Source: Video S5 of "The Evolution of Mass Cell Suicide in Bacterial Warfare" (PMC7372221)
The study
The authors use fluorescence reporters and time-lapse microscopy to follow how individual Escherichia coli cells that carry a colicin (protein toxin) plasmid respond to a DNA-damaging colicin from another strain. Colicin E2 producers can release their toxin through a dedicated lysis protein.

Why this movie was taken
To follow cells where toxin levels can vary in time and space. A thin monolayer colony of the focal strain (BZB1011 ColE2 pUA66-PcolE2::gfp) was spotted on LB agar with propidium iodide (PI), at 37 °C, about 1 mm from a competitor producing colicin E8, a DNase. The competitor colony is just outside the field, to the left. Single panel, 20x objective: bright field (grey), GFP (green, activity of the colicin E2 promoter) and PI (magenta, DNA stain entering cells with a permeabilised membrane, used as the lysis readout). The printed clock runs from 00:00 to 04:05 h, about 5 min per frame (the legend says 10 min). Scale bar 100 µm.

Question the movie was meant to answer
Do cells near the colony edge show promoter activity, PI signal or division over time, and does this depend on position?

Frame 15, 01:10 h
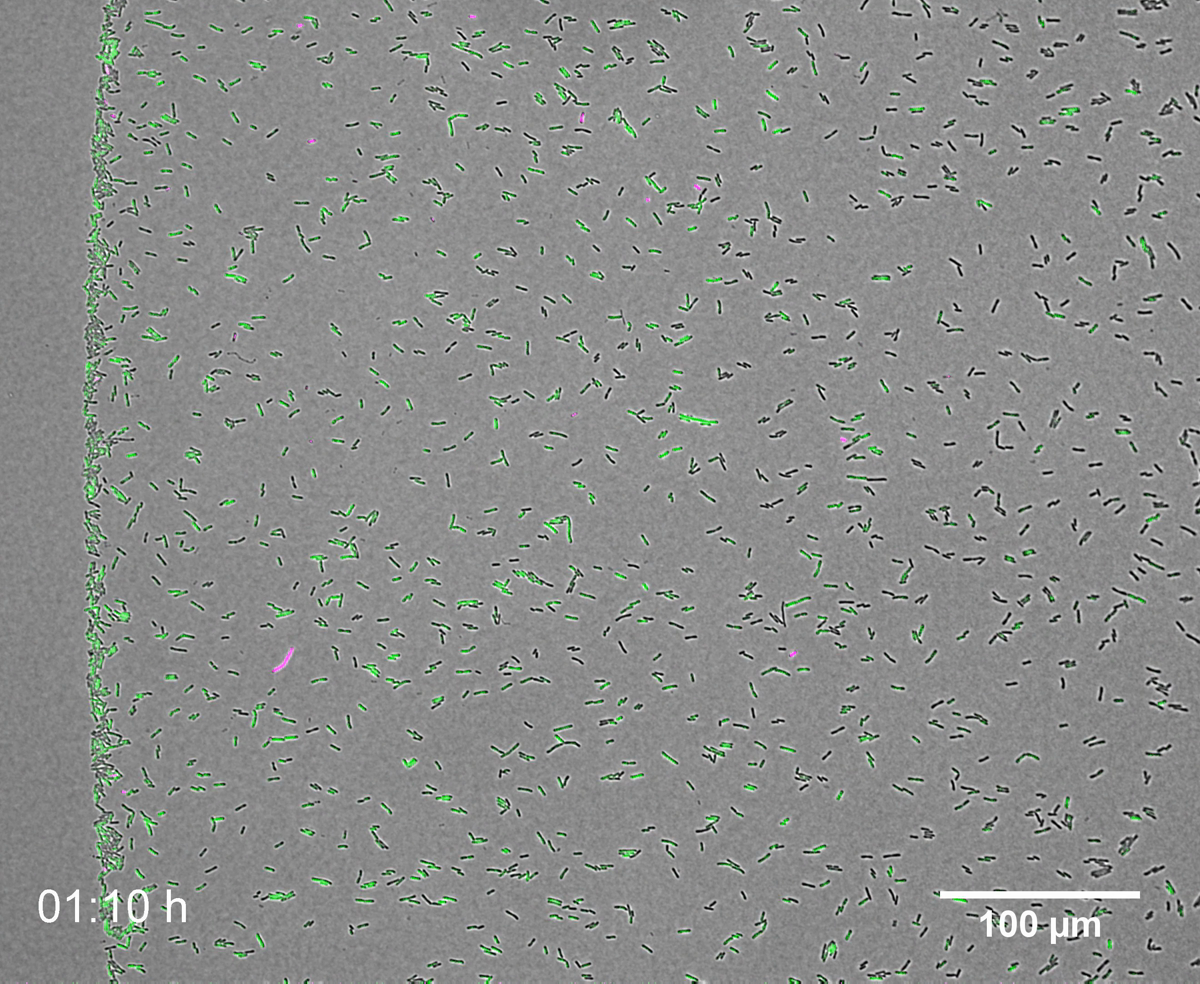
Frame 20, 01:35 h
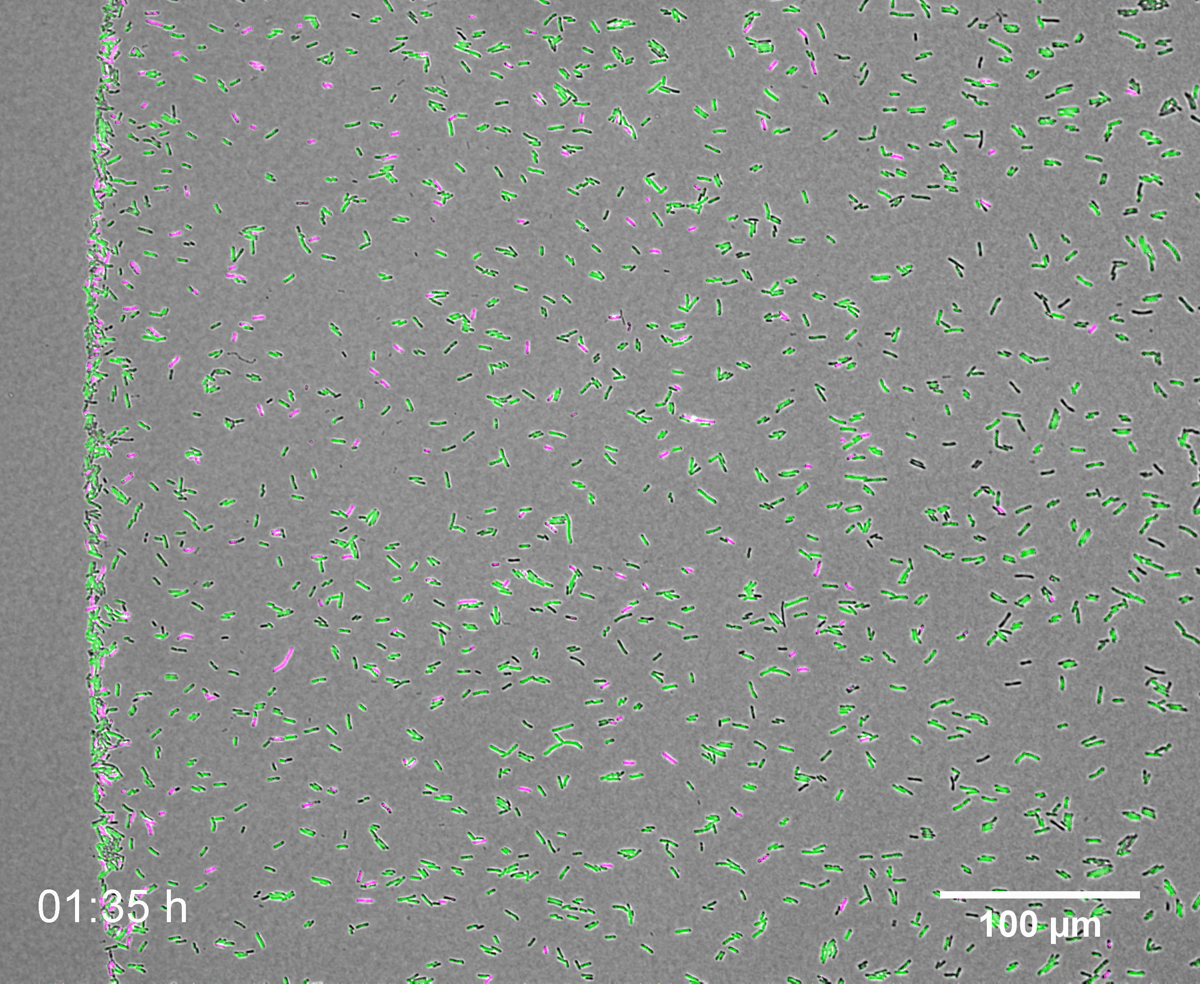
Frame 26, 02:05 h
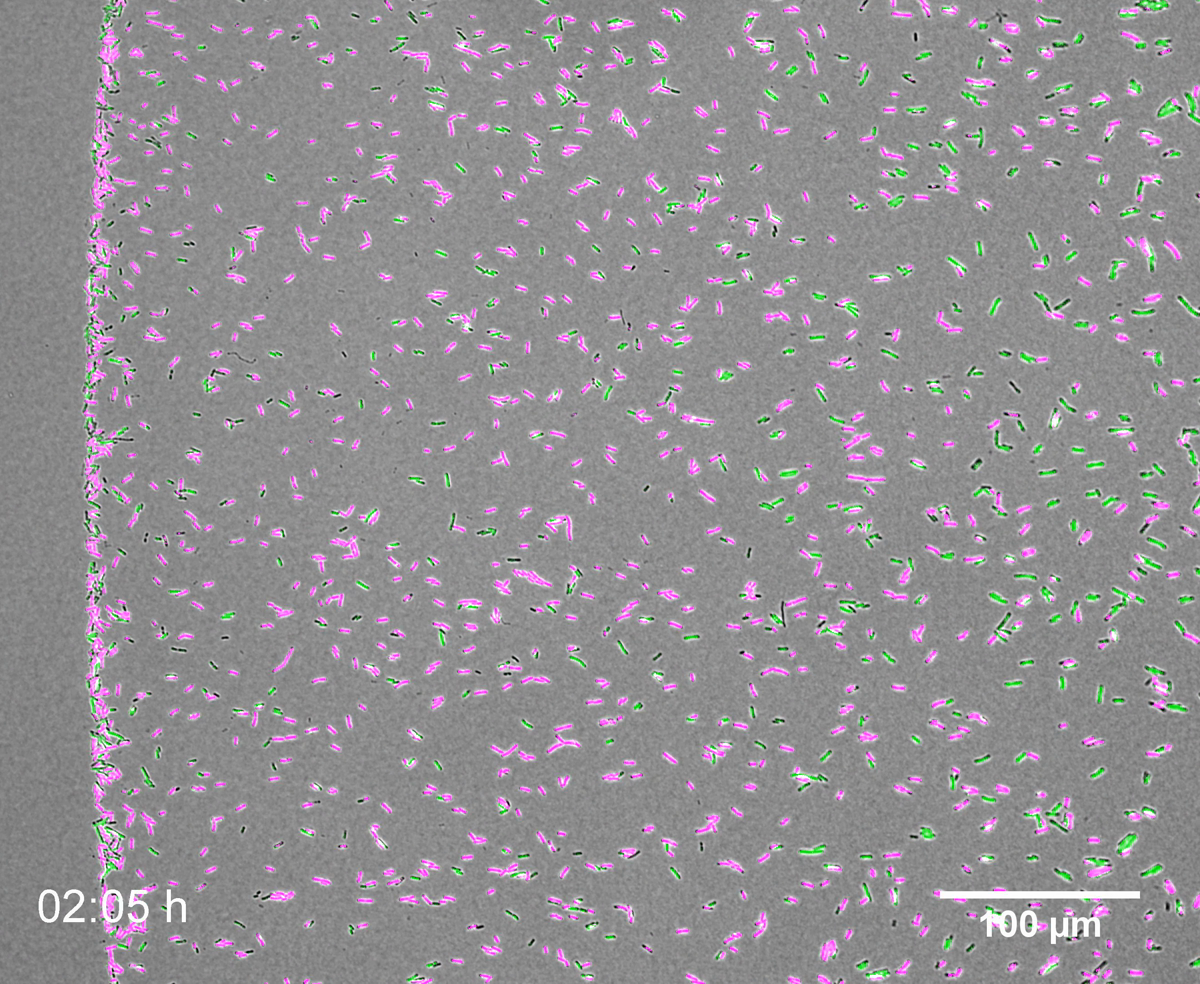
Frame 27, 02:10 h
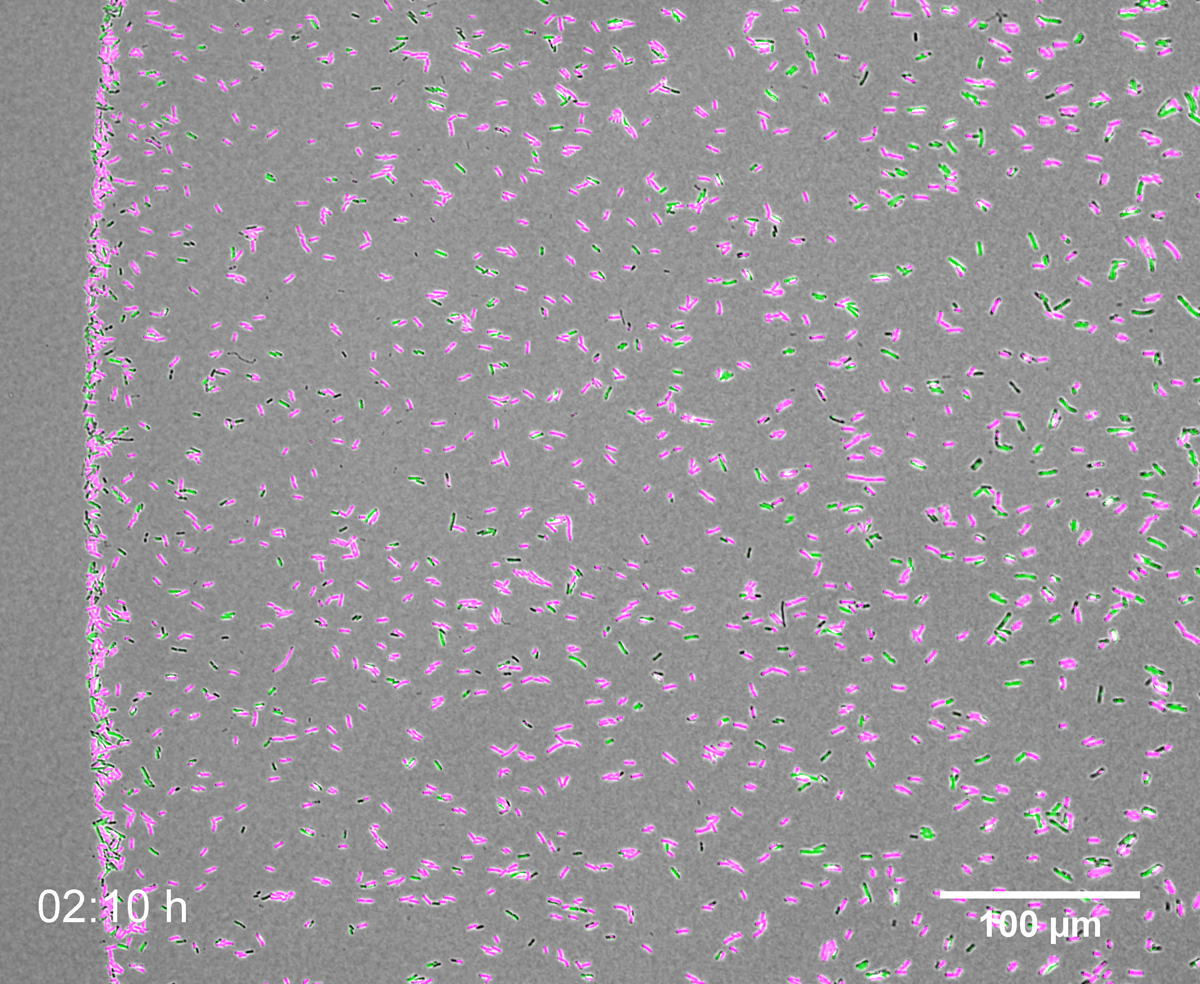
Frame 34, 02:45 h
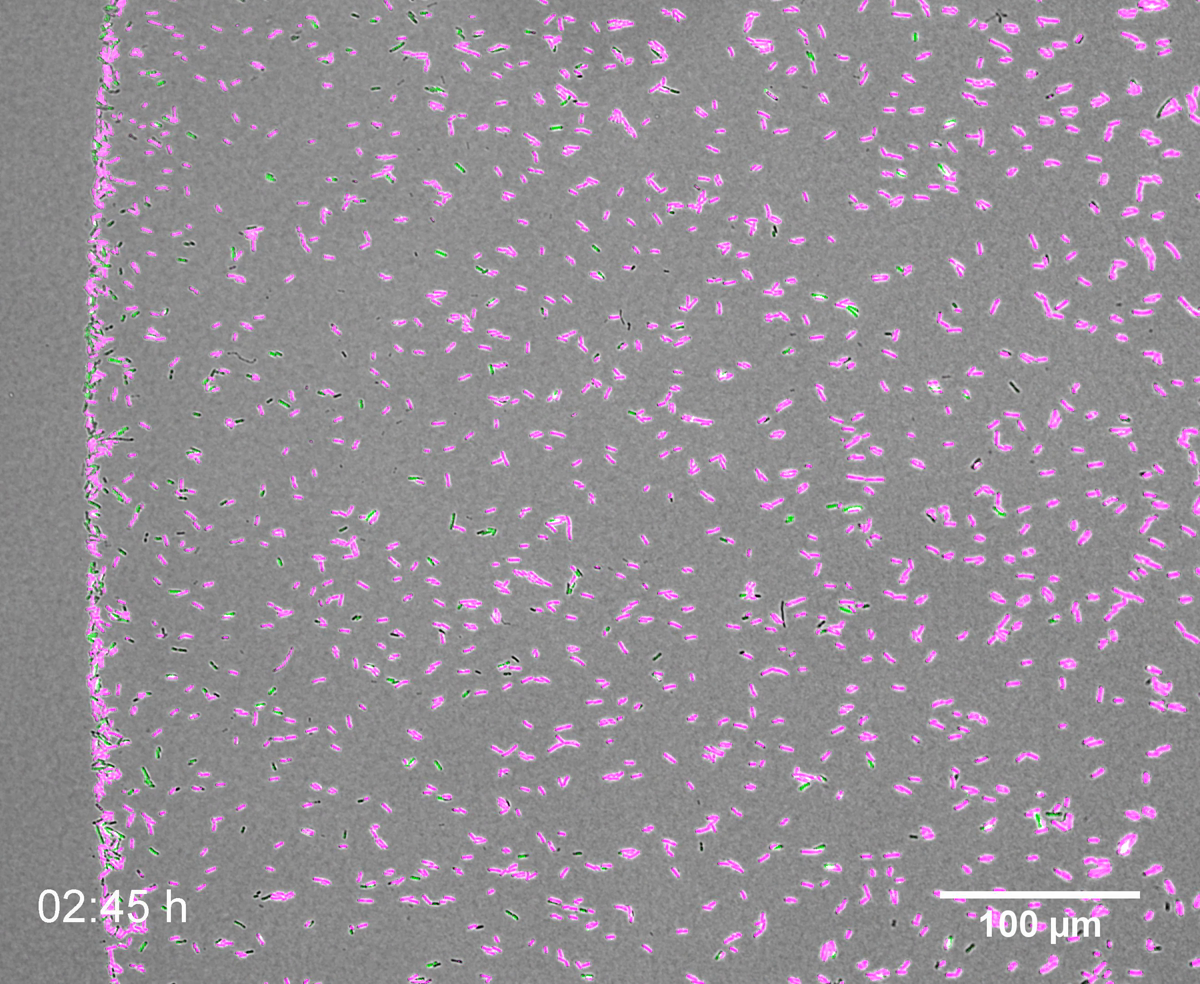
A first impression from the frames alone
Almost the whole population commits to colicin expression and then permeabilises, instead of a small producer minority doing so. Seen: GFP is sporadic at the start, rises from about 00:45, and marks most rods by about 01:30. Most rods are PI-positive by 02:45, and no division or regrowth follows. Known: colicin expression without strong damage is usually confined to a minority, and release through lysis protein kills the producer. Inference: when toxin arrives, the cells seem to switch from rare self-sacrifice to near-unanimous suicide. This could pay if these cells were already doomed by DNA damage and their E2 harms the attacker. The movie does not show E2 release or any benefit.

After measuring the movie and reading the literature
Nearly all attacked toxin producers self-lyse
When a rival's DNA-damaging toxin reaches this E. coli colony, 862 of 885 followed cells or small clusters switch on the toxin promoter and 828 of 885 become permeable, typically about 45 minutes later; this is the paper's own headline result.

What could not be tested comes first. No available movie uses a lysis-gene deletion, E8-immune cells or an E8-null competitor beside this monolayer, and none measures E2 release or benefit.

Within those limits the observation is real, and it is what the paper is about. At the start 2.6% of 885 followed regions (cells or small clusters) showed activity of the colicin E2 promoter; by 02:45, 862 of 885 had done so and 828 of 885 had taken up PI. Green came first in 812 of the 814 showing both, by a median of 45 min. In single-cell-like regions alone PI reached 180 of 197, and green came first in 174 of 174.

Some measurements go against a perfectly clean sequence. PI appeared in 14 of 23 regions that never crossed the green threshold, 48 green regions never took PI by 02:45, and 15 min after PI onset green was still present in 33 of 174 single-like regions. Clusters and overlay colours may explain part of this.

'Whole population' is too wide: the field reaches 0.55 mm inward. PI-negative regions fall from 23/185 near the margin to 3/210 at the far side. The paper's wider sampling finds 75.5% lysis near the edge, 97.3% further in and 0.8% far away. Both waves move inward with a nearly constant lag, which fits toxin arrival setting the start; that is inference.

The other movies agree. With the colicin plasmid, 24 of 24 green objects given E8 reach strong PI; without it, 0 of 17 do. A dense 3D colony fills with PI, by eye, while its plasmid-free control stays near 0% (Fig S2). This supports plasmid-dependent self-lysis over killing by E8; the lysis gene itself is inferred.

The evolutionary reading is the paper's own: at the dose of peak self-lysis, plasmid-free cells are nearly all dead and PI-negative. Benefit remains an argument. The nearest other paper saw near-unanimous, synchronised ColE2 expression under mitomycin C (PMC4353708); without attack expressers are a rare minority (PMC5292716). Nothing is left as new.

One caveat: in the plasmid-free control 4 of 17 green objects lose GFP fully and 1 partly, with at most weak PI, so PI-negative may not always mean an intact membrane. In the main movie only four of 885 regions lost green without PI by 02:45.

Verdict: confirmed, interpretation supported, fully reported in the source; low interest as a new finding.

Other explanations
1. E8 damage itself permeabilises the cells (about 3%). For: in Video S4, 4 of 17 green plasmid-free objects lose GFP fully and 1 partly, late, one with weak PI (95th percentile +12 grey levels, against a median of 34 in S3 magenta pixels; scaling may differ between movies). Against: 0/17 reach strong PI.
2. Autoinduction by E2 from early lysers is the main driver (about 4%). For: E2 autoinduction is known. Against: GFP was positive in 88% of regions at 01:30, before most PI. Not tested directly: needs an E2-immune or E2-null focal strain.
3. PI toxicity, light stress or display scaling (under 1%). Against: S4 cells on PI agar lack strong PI; lysis is 0.8% at 1.9 mm (Fig 3B).
4. Colour bleed-through or overlap (under 1%). For: flipped masks score 20%, and GFP lingers beside PI in some regions. Against: the rates are 94-97%, with GFP first by about 45 min.

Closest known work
PMC7372221 (opened; the source): same movie, result and interpretation. Nothing of the finding is left as new.
PMC4353708 (passages opened; nearest other paper): ColE2 operon under mitomycin C. Same: nearly all cells eventually respond, and at high stress they do so in synchrony about 60 min after induction. Differs: a chemical inducer, not a competitor's colicin in space. It also reports ON fractions saturating at 75% (toxin gene) and 68% (lysis gene).
PMC5292716 (passages opened): colicin expressers are a rare minority without an attacker, and seldom lysed; the contrasting baseline.
PMC7055308 (abstract only): timing of ColE2 release and competitive success; sensitive competitor.
PMC2994835 (abstract only): heterogeneous SOS and colicin expression.

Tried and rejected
Drift (at most 1 px), threshold choice (no effect of note), chance overlap (20%), brightness change at frame 27 and focus loss at the end (small effect). Clusters inflating the count: single-cell-like regions give 180/197 PI-positive, slightly lower. Many cells losing GFP without PI in the main movie: 4 by 02:45. Earlier count of 18 S4 objects included a 3-px border fragment; corrected to 17. Scripts 16 and 17 failed; their output was discarded. Searches found the source again and nothing closer on retaliation.

